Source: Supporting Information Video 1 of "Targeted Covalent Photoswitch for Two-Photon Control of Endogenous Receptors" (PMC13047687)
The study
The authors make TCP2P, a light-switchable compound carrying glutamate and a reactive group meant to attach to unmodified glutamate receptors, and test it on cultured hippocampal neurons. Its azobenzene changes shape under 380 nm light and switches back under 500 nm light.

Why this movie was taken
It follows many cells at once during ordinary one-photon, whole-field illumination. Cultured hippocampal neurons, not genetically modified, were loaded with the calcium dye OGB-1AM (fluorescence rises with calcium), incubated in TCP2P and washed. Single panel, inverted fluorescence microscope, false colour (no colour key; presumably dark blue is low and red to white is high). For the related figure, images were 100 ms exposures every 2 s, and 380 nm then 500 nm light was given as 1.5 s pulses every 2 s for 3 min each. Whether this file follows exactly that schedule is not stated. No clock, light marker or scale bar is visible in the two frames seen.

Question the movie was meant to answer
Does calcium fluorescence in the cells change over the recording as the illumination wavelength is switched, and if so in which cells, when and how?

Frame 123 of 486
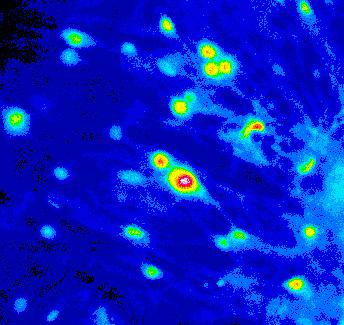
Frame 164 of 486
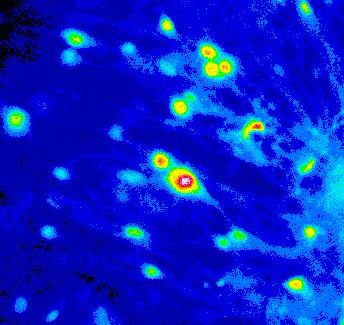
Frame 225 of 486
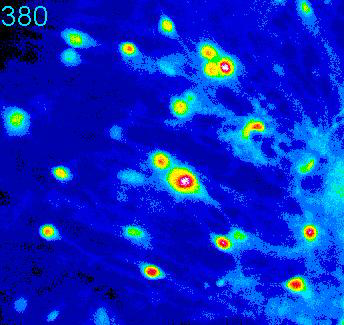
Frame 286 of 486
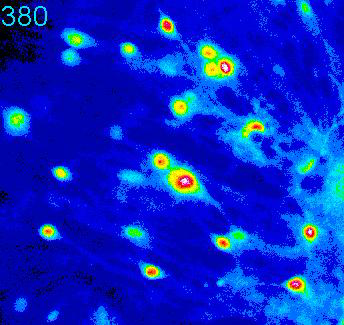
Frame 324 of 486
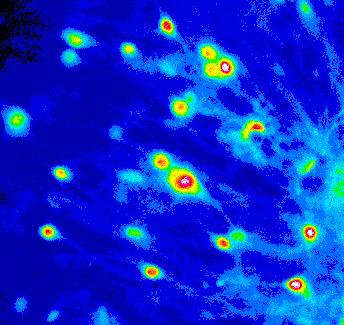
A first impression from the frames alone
A neurite appears to run from an early responder to a later one, lighting up before the second soma rises. Seen: at frame 195 the first soma is already raised and a faint line extends from it, while the second soma is still near its starting level. By frame 208 both are high and the line remains faintly visible to the end. Known: firing neurons can recruit synaptic partners. Inference: part of the staggered onset could be transmitted along a visible connection instead of each cell responding only to its own tethered glutamate. The line could also belong to a different cell, or the onsets could be independent.

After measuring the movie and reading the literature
First-responding neuron's own branch lights, bypassing its neighbour
When violet light switches on the tethered glutamate, the first neuron to jump brightens together with a long branch that appears to be its own and runs past the next cell, which climbs separately and slowly, so the movie does not show one neuron exciting the other.

What cannot be tested comes first. Whether one neuron drove another needs TTX, release block or light on one cell. The paper has none in its calcium imaging, and frames 1.3-2 s apart cannot resolve a synapse. What follows concerns one process and one pair of cells.

The observation holds. Under 380 nm light the isolated neuron A jumps at frame 193 and a branching line about 200 px long appears from it. Its near part and the part beyond the neighbour B exceed every shifted copy of the track (0 of 1,991 and 0 of 1,739). The stretch between is weaker (30 of 2,252 as large). A leads B by 3 to 10 frames depending on the criterion.

The line is best read as A's own neurite. All nine segments follow A, with no added contribution from B, and reach half-plateau in A's jump frame. Against this, only seven of nine cross a strict threshold at that frame, and six of nine single points are too noisy to time.

Recruitment of B is not supported. The traced line stays 7 px outside B's soma and runs on. B has begun to rise one frame before A's jump, climbs as a ramp, and its largest steps do not match A's. B has a small blip at A's jump, but D, away from the line, has a bigger one, and D starts with or before A. A mildly positive baseline A-B correlation (0.28) points the other way, though an unrelated pair reaches 0.34.

In the second movie a line also lights with the first responder, in seven of seven segments. Two somata lie within 8 px of it and neither rises. A lit process is not universal: three of nine responders in the main movie show one clearly.

Onset rank increases with distance from the first cell here (rho 0.83, p 0.01), but not in the second movie (rho 0.31, p 0.61, five cells).

In print, Fig. 3a already plots staggered somatic onsets without comment, and Fig. 5 shows signals on processes. The nearest paper opened, PMC12839610, reports staggered onsets in hippocampal neurons and attributes them to early inhibitory cells. Near-simultaneous dendrite and soma calcium is also published (PMC9795003). The finding is real but ordinary; firing, channels and branch identity are inferred.

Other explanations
1) Synaptic recruitment of B by this process: about 8%. For: A leads B; baseline correlation 0.28 (E-G is 0.34); contacts on unseen dendrites possible. Against: B begins rising at 192, before A's jump; 3-10 frame lag; no matched steps; D and C behave alike without the line; 0 of 2 in Video 2. A synaptic delay is below the frame interval, so not excluded.
2) Diffuse network spread or spatial gradient as contributor: about 15%. For: onset against distance from first cell, rho 0.83, permutation p 0.01, nine cells, chosen afterwards. Against: in Video 2 rho 0.31, p 0.61, five cells; light or labelling gradients would look the same.
3) Early inhibitory cell A holding others back: about 10%. For: published in hippocampal culture. Against: cell type unknown.
4) Glare or display artefact: about 3%. For: 16-level display. Against: 0 of 1,739 shifted tracks match the distal step.
5) Part of the line, especially past B, is another early cell's process: about 10%. For: weak middle link. Against: A-like time course.

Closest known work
Nearest, PMC12839610 (opened, passages): hippocampal neurons respond non-simultaneously to KCl, domoic acid and glutamate; early cells are GABAergic with calcium-permeable kainate/AMPA receptors, and GABA-A block abolishes the delay. Same: staggered onsets under glutamate-receptor drive. Differs: drugs not light, identified cells, no neurite.
PMC9795003 (opened, passages): depolarised cultured hippocampal neurons, calcium in dendrites up to about 1 s before soma. Same: process and soma rise within one of our frames. Differs: faster imaging.
PMC3604637 (opened, passages): lit LiGluR neuron makes a connected unlabelled neuron fire. Same: proposed mechanism is possible. Differs: one cell targeted, paired recording.
PMC4961765 and PMC6385291 (opened, passages): related photoswitches; no match in passages seen.
PMC13047687 (source, opened).
Left as new: only that it is this compound and one cell; no new principle.

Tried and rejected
Kymograph for a moving front: none resolved. Matching A's and B's jumps: none convincing; B's blip at 193 is weaker than D's. Spontaneous events for coupling: only two, single-frame, in C and H. Single-point distal test: fails at 6 of 9 points, replaced by wider averages against shifted tracks, where the middle section is weaker. Distance gradient: not repeated in Video 2. A general rule that every responder lights a process: dropped, 3 of 9 clear. Drift and repeated frames excluded.

